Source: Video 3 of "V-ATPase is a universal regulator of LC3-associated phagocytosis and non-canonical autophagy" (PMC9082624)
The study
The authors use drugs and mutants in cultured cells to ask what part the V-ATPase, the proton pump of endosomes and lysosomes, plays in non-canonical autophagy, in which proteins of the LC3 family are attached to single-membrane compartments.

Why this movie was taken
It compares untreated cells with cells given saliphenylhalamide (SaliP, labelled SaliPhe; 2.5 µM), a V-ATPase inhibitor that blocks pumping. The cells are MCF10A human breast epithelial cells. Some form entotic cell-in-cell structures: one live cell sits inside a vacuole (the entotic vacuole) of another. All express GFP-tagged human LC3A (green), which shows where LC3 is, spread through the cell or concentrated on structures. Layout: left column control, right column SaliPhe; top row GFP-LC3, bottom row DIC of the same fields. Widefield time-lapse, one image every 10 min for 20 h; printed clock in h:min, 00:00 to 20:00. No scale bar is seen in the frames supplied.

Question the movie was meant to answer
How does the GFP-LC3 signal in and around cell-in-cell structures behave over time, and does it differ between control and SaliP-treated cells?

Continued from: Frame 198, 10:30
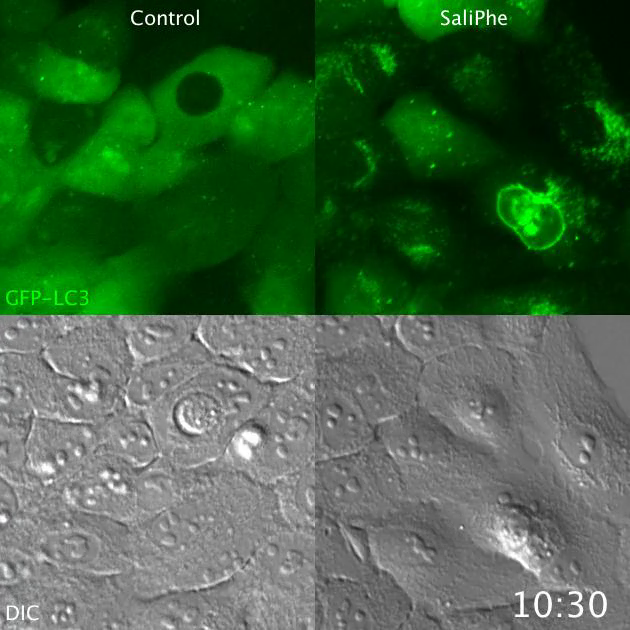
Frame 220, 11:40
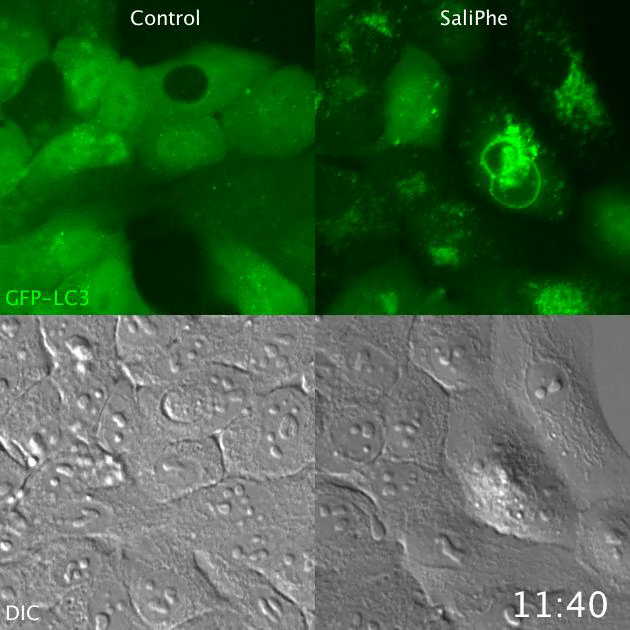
The SaliP host still holds LC3 on its entotic vacuole eleven hours after coating began, but it is redistributing the LC3-bearing material around it. From 11:00 the host becomes more compact and carries the vacuole with it, while its loose puncta gather into a dense cap beside the waist and upper lobe, probably LC3-bearing vesicles drawn together on microtubules. Internal GFP recedes from the lower lobe and masses toward that cap, leaving a darker lumen inside a thin, continuous rim. Contents moving between joined lobes would explain this better than digestion, although widefield cannot separate the internal mass from host vesicles lying over it, and some local loss is possible.

The control host's vacuole flattens into an oval with a smaller outline, and its corpse loses relief in DIC, consistent with slow resorption, stretching by the elongating host, or both. No LC3 rim returns. The dark area that opens below contains nucleated cells in DIC, so it reflects weak reporter expression rather than another vacuole.

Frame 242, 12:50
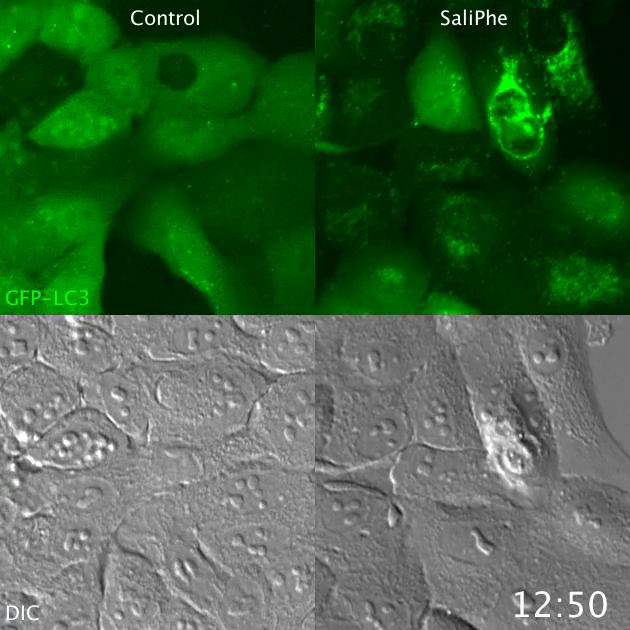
The SaliP host narrows and elongates between its neighbours, and the LC3-bearing material around its entotic vacuole is drawn out with it. The dense cap seen at 11:40 tapers into a stalk from the upper lobe by 12:10 and lengthens through 12:40, while a file of puncta beside the vacuole becomes a short side branch near the waist by 12:30. Membrane tubules or vesicles aligned on microtubules could both look like this, so the tail lost by 09:10 was not a one-time event. The rim, now over twelve hours old, becomes beaded but stays largely continuous. GFP reappears in the lower lobe, which was mostly dark at 11:40, so contents are moving. Bright signal within the whole outline nevertheless keeps falling, to under a third of its area, so slow loss is going on as well.

The control vacuole becomes about a tenth smaller and rounder, and is less sharply dark. Its corpse has lost most of its relief in DIC, which fits slow resorption, though cytoplasm over a shrinking vacuole would also add haze. The host spreads without recoating it with LC3. The SaliP vacuole shows no such shrinkage.

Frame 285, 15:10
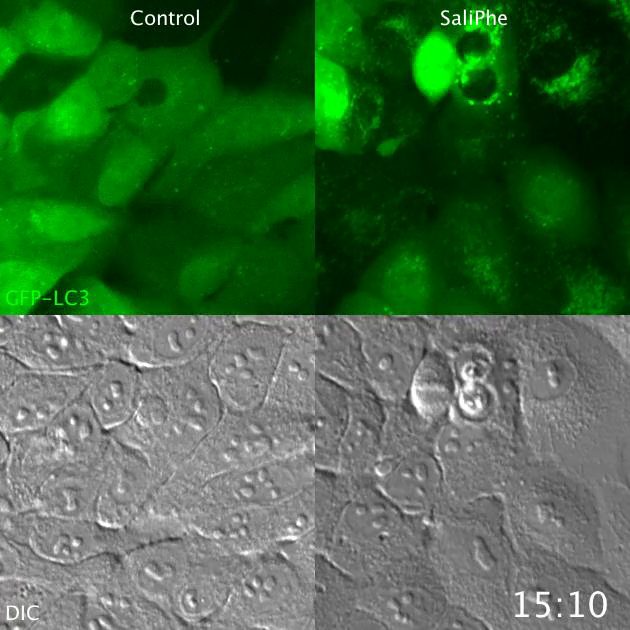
The SaliP host's entotic vacuole now loses most of its remaining bright contents, while LC3 stays around it more than fourteen hours after coating began. The signal had been fading gradually for hours, but the lower lobe darkens sharply between 12:50 and 13:30, and by 15:10 both lobes are dark inside with dense, refractile cores in DIC. Slow digestion, leakage, or GFP-bearing host vesicles moving off the lobes could each explain this, so internal GFP alone is weak evidence about digestion. The stalk shortens into clusters around the lobes, and the smooth rim becomes coarse and beaded, perhaps as LC3 is released in patches or replaced by docked vesicles. The coat is changing, but far later than in the control.

The adjacent SaliP-treated cell rounds by 15:10 with a band across it in DIC, probably entering division.

The control vacuole loses about two fifths of its outlined area and becomes a small round compartment with only a faint remnant in DIC, so resorption is now clearer; no LC3 rim returns.

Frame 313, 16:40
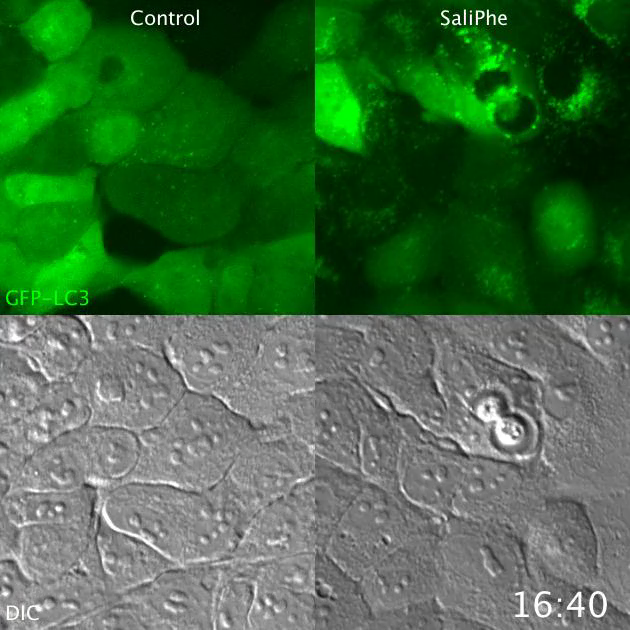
The SaliP host still keeps LC3 on part of its entotic vacuole about sixteen hours after coating began, but the coat is now uneven. The lower lobe retains a thin, nearly continuous rim with beads, while the upper lobe's edge is patchier and bordered by a dense crowd of host puncta, which fits local LC3 release or docking of LC3-bearing vesicles. Both lobes remain joined around refractile cores, and DIC shows a clear halo around the lower core, so corpse remnants persist despite the loss of bright contents. Hazy GFP over part of the lower lobe by 16:40 could be moving contents, or cytoplasm from the neighbour lying over it.

That neighbour's band was a metaphase plate: the cell divides by 15:30 and its daughters flatten from 15:50, so mitosis still completes under the drug.

The control vacuole shrinks further and grows hazier around a faint remnant, without an LC3 rim, consistent with continuing slow resorption.

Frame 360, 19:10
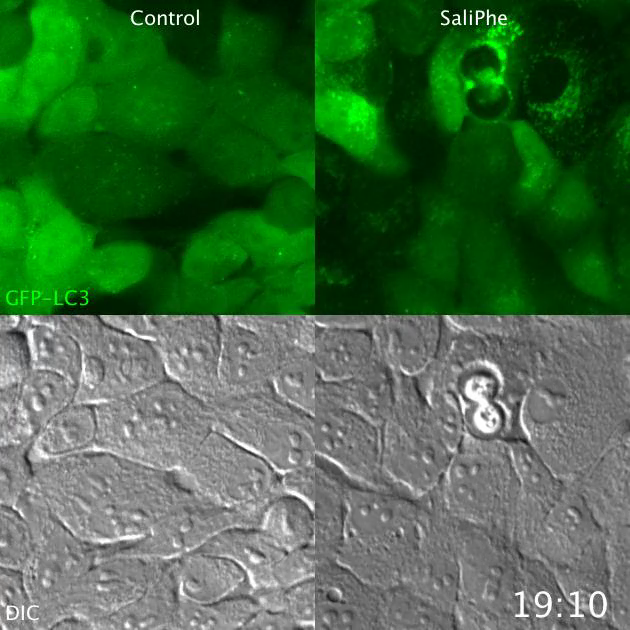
The SaliP host still holds LC3 on its entotic vacuole more than eighteen hours after coating began. Both lobes stay joined as the vacuole turns upright by 17:50. By 19:10 a thin rim is traceable around each lobe, so the upper lobe's patchiness at 16:40 was not the start of steady LC3 loss. The brightest LC3 lies at the waist and in puncta crowded at the upper end, probably docked or tethered vesicles. Both lobes keep refractile cores with dark space around them, so corpse breakdown remains incomplete. Haze remains near the waist after the overlying neighbour shifts away, making material within or attached to the vacuole likelier than that cell's cytoplasm.

A SaliP-treated cell rounds by 16:50, shows a metaphase plate at 17:00 and is two bodies by 17:20, another division that runs through promptly under the drug.

The control vacuole persists as a small, hazy remnant with no LC3 rim, so its last stage of resorption is slow, while nearby control cells also round, some probably for mitosis.

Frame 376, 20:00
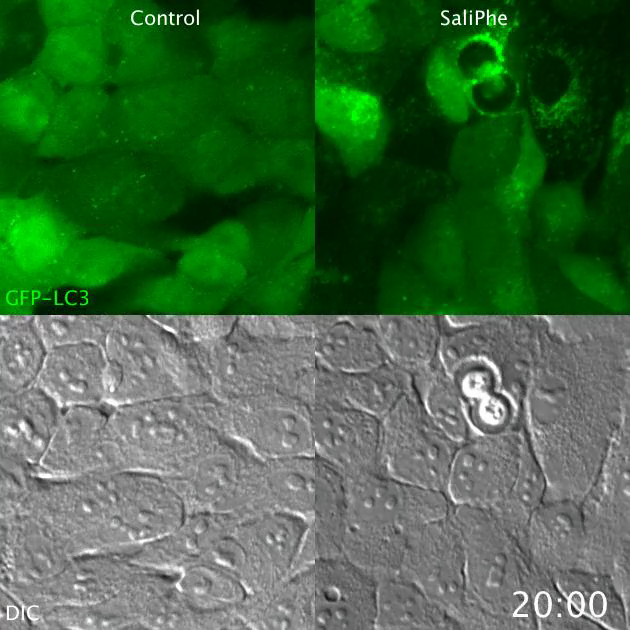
The SaliP host ends the movie with LC3 still on its entotic vacuole, more than nineteen hours after coating began; the control's strong coat had largely gone within about two. Both SaliP lobes keep beaded rims, and the lower one is traced almost completely at 20:00. The puncta crowded at the upper end thin out as bright LC3 lines that lobe's edge, perhaps by docking, though vesicles may simply have dispersed. Refractile cores and haze at the waist persist, so breakdown remains incomplete. Lasting LC3 could mean failed maturation or release without proton pumping, or continued attachment, since other work proposes that SaliP raises the assembly of the pump that recruits ATG16L1 (PMC11361636). One vacuole per condition cannot exclude ordinary variation.

The control keeps only a small remnant, narrower by 20:00, with no LC3 rim. Beside it, a cell rounds by 19:30, forms two bodies by 19:50 and is flattening at 20:00, a probable division. Another rounded control cell respreads without visible cleavage, so rounding alone was weak evidence for mitosis.

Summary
In entosis, a host epithelial cell encloses a living neighbour in a single-membrane vacuole. In other work, the host briefly attaches LC3 to that membrane, then fuses lysosomes with it and digests the inner cell. At 00:00 both hosts hold LC3 mostly in the cytoplasm. Both vacuoles smooth out, and a continuous GFP-LC3 rim appears by 00:30, reaching about twice the cytoplasm at 00:40. The control rim falls to about 1.2 times by 02:00 and never returns. Its vacuole swells until about 04:10, then shrinks, to roughly a quarter of its peak area by 15:10, and its granular corpse loses relief at about 10:00-12:00. The SaliP host keeps its coat, at about three times the cytoplasm from 02:40 to 10:30, while its vacuole pinches into two joined lobes from about 01:20 and does not shrink through 12:50. GFP within it brightens for hours, fades gradually from about 08:00 and drops at 13:10-13:30; refractile cores remain at 20:00. Both hosts divide with the vacuole inside. SaliP-treated neighbours hold many LC3 puncta but still move and divide, so general toxicity is an unlikely cause.

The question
GFP-LC3 coats both entotic vacuoles at about the same time (absent 00:20, present 00:30). The control coat is transient, largely gone by 02:00; the SaliP coat lasts beyond nineteen hours, beaded and uneven late on (compare 03:50, 07:00, 11:40 and 20:00). A coat within about an hour is typical in other MCF10A work (PMC7822940). The difference is clear for this pair, but the movie answers the question only partly, with one vacuole per condition and an unstated time of drug addition. It also cannot tell failed LC3 release from continued attachment: SaliP is proposed to increase V-ATPase assembly (PMC11361636), which could keep recruiting ATG16L1. The manner of death may differ too, since another V-ATPase inhibitor shifts inner cells to apoptosis (PMC7822940).

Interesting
1. Both vacuoles lose their lobed outline before LC3 appears, and the control vacuole loses about a third of its area in the same 10 minutes as its rim forms. An ionic or osmotic change, or inner-cell death, might trigger pump assembly and coating. The smoothing comes first; whether fluid loss precedes coating is unresolved. Test: faster imaging of LC3 with V1 subunit, pH and death reporters while altering osmolarity.

2. The SaliP vacuole remains a figure-eight through most of the movie, even through host division, with LC3 around both lobes. Its inner cell may have split or been constricted, or vacuole fission may have failed. The shape is certain; one continuous lumen is likely but unproven. Test: confocal imaging with separately labelled host and inner-cell membranes, and bleaching of a lumenal dye in one lobe.

3. LC3-positive tails form and disperse beside the SaliP vacuole (08:10-09:10, 11:40-12:50). They could be stalled recycling tubules or vesicles lined up on microtubules. I am moderately sure they are host structures, but unsure which kind. Test: super-resolution or correlative electron microscopy, nocodazole, and lysosome and tubule markers.

